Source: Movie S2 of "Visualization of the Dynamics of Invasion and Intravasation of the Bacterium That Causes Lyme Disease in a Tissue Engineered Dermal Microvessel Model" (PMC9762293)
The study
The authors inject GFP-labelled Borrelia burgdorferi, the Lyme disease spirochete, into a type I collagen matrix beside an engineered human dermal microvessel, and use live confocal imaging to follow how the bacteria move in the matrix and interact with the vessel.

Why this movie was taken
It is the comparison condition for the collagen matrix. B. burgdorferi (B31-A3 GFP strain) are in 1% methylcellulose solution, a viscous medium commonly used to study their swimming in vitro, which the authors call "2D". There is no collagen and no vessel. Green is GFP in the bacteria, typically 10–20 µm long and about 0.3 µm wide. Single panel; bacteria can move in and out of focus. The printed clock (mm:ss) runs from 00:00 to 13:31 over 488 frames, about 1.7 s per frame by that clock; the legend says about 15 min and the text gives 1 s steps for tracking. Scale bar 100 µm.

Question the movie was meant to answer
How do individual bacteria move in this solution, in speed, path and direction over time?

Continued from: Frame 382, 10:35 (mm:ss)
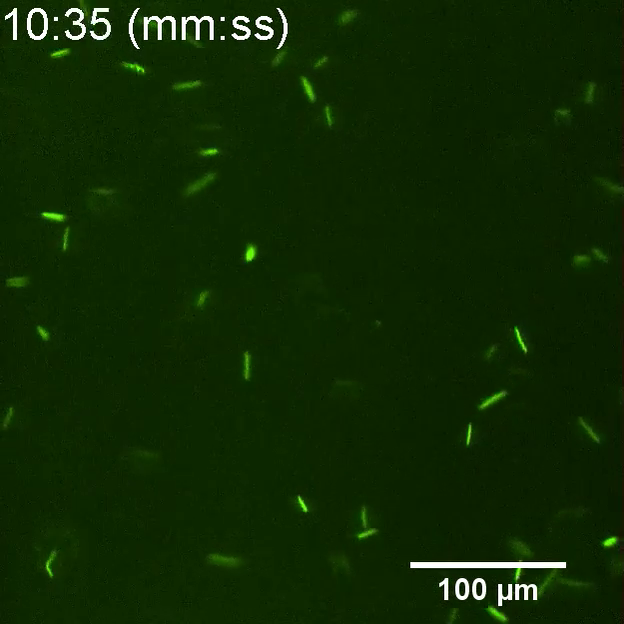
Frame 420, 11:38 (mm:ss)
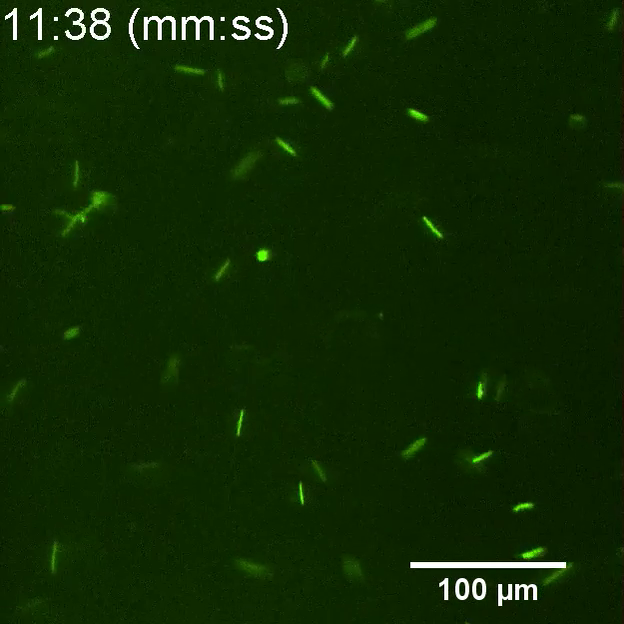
The spirochetes are still running at fluctuating speed, and several now converge on one spot. At upper left, a cell appears to swim ~90–110 µm at roughly 2 µm/s and join others around a hazy spot present since 10:35; by 11:38 at least three outlines overlap there. Adhesion or entanglement is possible, but a shared projection from different depths is too, and nothing shows attraction.

In the right half, the cell that had stalled and nudged forward now backs up along its axis without a U-turn. It then runs upward for ~90 µm along a gentle curve, alternating between ~1 and ~2 µm/s and kinking at 11:07 without losing its course. The stall was therefore followed by a full reversal, probably both polar motors swapping sense. Another gains ~115 µm from 10:57, building to almost 4 µm/s before slowing to ~1. A longer cell crosses a neighbour's outline at 10:45, parts from it, nearly stalls by 11:17, bends and recovers weakly. Motor output or wave shape probably varies within these runs.

The crumpled cell left of centre is now nearly round, over 100 s after folding. A passing flex looks unlikely; it may stand end-on, remain folded or have become a round body, a stress form known in *Borrelia*.

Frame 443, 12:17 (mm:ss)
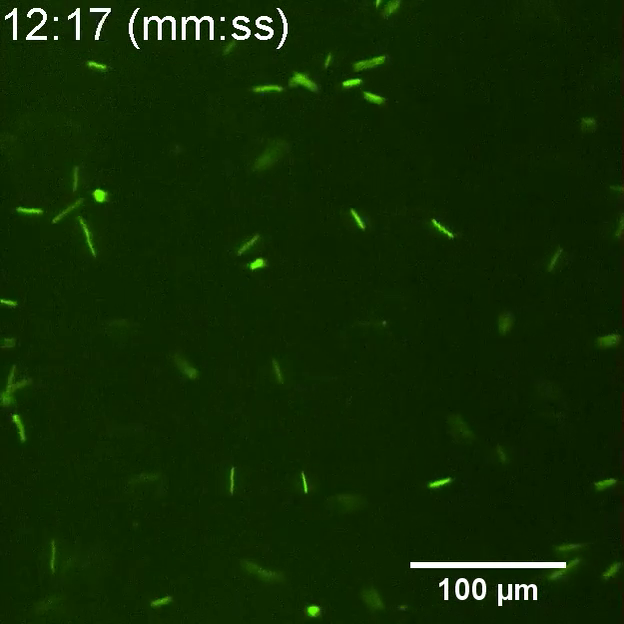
The spirochetes that had converged at upper left are dispersing, so no lasting attachment held them: by 12:17 at least three lie apart, some pivoted or moved off, while the hazy spot has sharpened into a compact bright body that stays put. It may be another folded or end-on cell. New overlaps at the left edge carry the same uncertainty about depth.

The crumpled cell left of centre is elongating again, to ~11 µm by 12:17. That weakens my round-body suggestion and favours an end-on or folded cell.

In the right half, one cell shows its cleanest zigzag wave at 11:57–12:04, rotating roughly 25–30° with only ~6 µm of net travel, probably flexing. Elsewhere two neighbours start up and to the right together, but one stalls and blurs near 12:04 while the other gains ~90 µm at ~2.4 µm/s. Below mid-field, one cell backs from a small advance and runs ~40 µm downward as another swims ~70 µm upward, so propulsion remains each cell's own.

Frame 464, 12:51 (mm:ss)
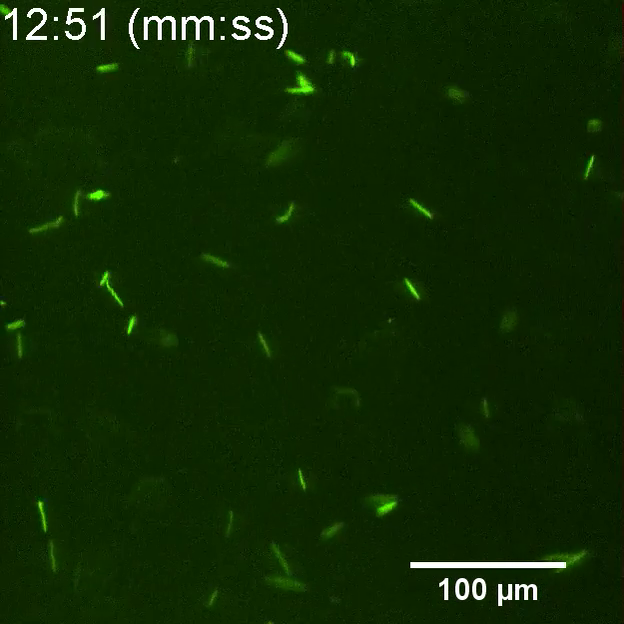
The crumpled spirochete left of centre has recovered: it opens to ~17 µm by 12:34, kinks at 12:40, and has travelled ~27 µm leftward by 12:51, averaging under 1 µm/s. That rules out my earlier suggestion of a lasting round body; it was probably folded or standing nearly end-on, with its motors still working. The compact body at upper left also starts to elongate in place, and a bright spot at the lower edge opens into a ~20 µm cell that moves ~40 µm upward, so compact shapes here can be temporary states of motile cells.

Run and flex still alternate. Near mid-field one cell advances ~57 µm at roughly 1–2 µm/s without reversing, while its neighbour swims ~27 µm by 12:28 at ~2.4 µm/s, then stalls, bends, straightens and hooks. The bright zigzag cell in the right half has regained lengthwise travel: it swims ~33 µm down and to the left by 12:33, meets a hazy cell and stays nearly still over it until 12:51, with depth and contact unresolved. A dim neighbour straightens and moves ~25 µm up its axis, probably as its motors return to opposed rotation.

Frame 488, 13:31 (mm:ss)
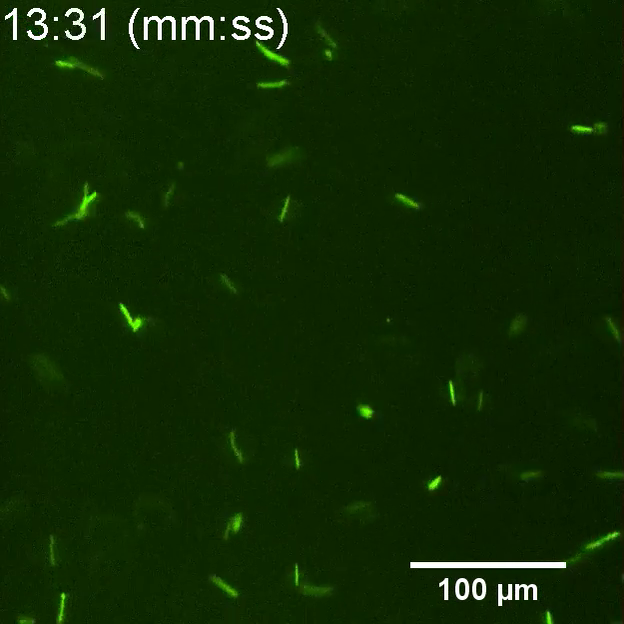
The spirochetes end the movie as they began, each running, stalling or reversing on its own schedule. In the right half, one holds a steady ~1.5–2 µm/s for ~70 µm along a gently curving path. Above it, another covers ~80 µm at ~2 µm/s while coming into focus.

Below, a cell runs ~48 µm up and to the right until 13:11, then backs up ~14 µm without an apparent U-turn, probably as both polar motors swap sense. Its neighbour emerges beside a hazy cell and runs rightward at ~3–4 µm/s.

Left of centre, two cells on one axis overlap, slide apart and overlap again, so the outline ranges from ~18 to ~33 µm without division. Three outlines meet again at upper left; depth remains unresolved.

A dim hooked cell below centre becomes compact and bright, folded or end-on. Across 13.5 minutes, speeds ranged from near zero to ~6 µm/s, with no shared direction: the cells' motors set the paths, and flexing and reversals redirect them.

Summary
Each *Borrelia burgdorferi* cell swims independently. From other work, polar bundles of periplasmic flagella bend the cell body into a travelling wave. Opposed motor rotation drives runs, same-sense rotation produces flexing, and swapping both senses reverses the cell. The motors are not visible here, so these links are inferred.

Dispersed spirochetes (00:00) ran, stalled, flexed and reversed without synchrony throughout. One ran ~330 µm between 02:01 and 03:41. Another pivoted ~75° with little travel (03:10–03:24). One shuttled along its axis by 05:21, and another ran up ~40 µm, then backed down ~90 µm by 08:37. The fastest crossed ~500 µm at ~4.5–6 µm/s (08:11–09:41). Two separate cells met end to end at 01:58, held together for over four minutes, and parted by 06:15. A cell that crumpled by 09:54 reopened and was travelling by 12:51. Most other encounters ended sooner, and some overlaps remained at 13:31. The population showed no progression toward a common state.

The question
Largely answered for motion in the focal plane. Across all tracked cells, net speed over 10 s had a median of ~0.5 µm/s and a mean of ~0.8; one reading in ten exceeded 2 µm/s, and speeds above 4 were rare. The median stayed at 0.5–0.6 in each quarter of the movie. Paths were mostly straight or gently curved. Where a cell moved well in two successive 13 s steps, it kept its heading within ~37° in ~85% of cases and reversed in ~10%. Direction changed through lengthwise reversals (04:38–05:21, 07:47–08:37) or flexing turns up to about a right angle (01:14–01:34, 06:58–07:18). Moving cells headed in all directions, and what looks like one passive speck shifted only ~40 µm between 03:03 and 13:31, so flow contributes little.

These speeds miss motion in depth, and tracks break when cells leave focus or cross. They also depend on the clock: 1 s frames would make them ~1.7 times higher. Apparent steps alternate in size over every six frames, so speeds over less than ~10 s are unreliable. Comparison with collagen needs the other movies.

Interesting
1. Two ~20 µm cells met tip to tip at 01:58, hinged and folded at their junction, and separated at 06:15; another pair stayed together for about a minute near the top (08:31–09:28). Their tips may adhere or entangle, and motility may free them. The separation alone looks like fission, but the cells were apart beforehand. Confidence is high that two cells met and parted, low for a physical bond. Test: mix strains of two colours and use fast volumetric imaging with a membrane dye to see whether the tips touch.

2. One spirochete stayed compact for over 100 s, then elongated and moved (09:54–12:51). It could have been a reversible fold or an end-on posture. Confidence is high that it recovered, low about its shape. Test: fast volumetric imaging with a membrane dye.

3. Runs strengthened or faded without reversing (04:28–05:31, 06:58–07:37). Motor output or wave efficiency may vary gradually, rather than only switching. Confidence is moderate, because tilt can mimic slowing. Test: three-dimensional tracking while measuring body-wave frequency and amplitude, with the proton motive force perturbed.

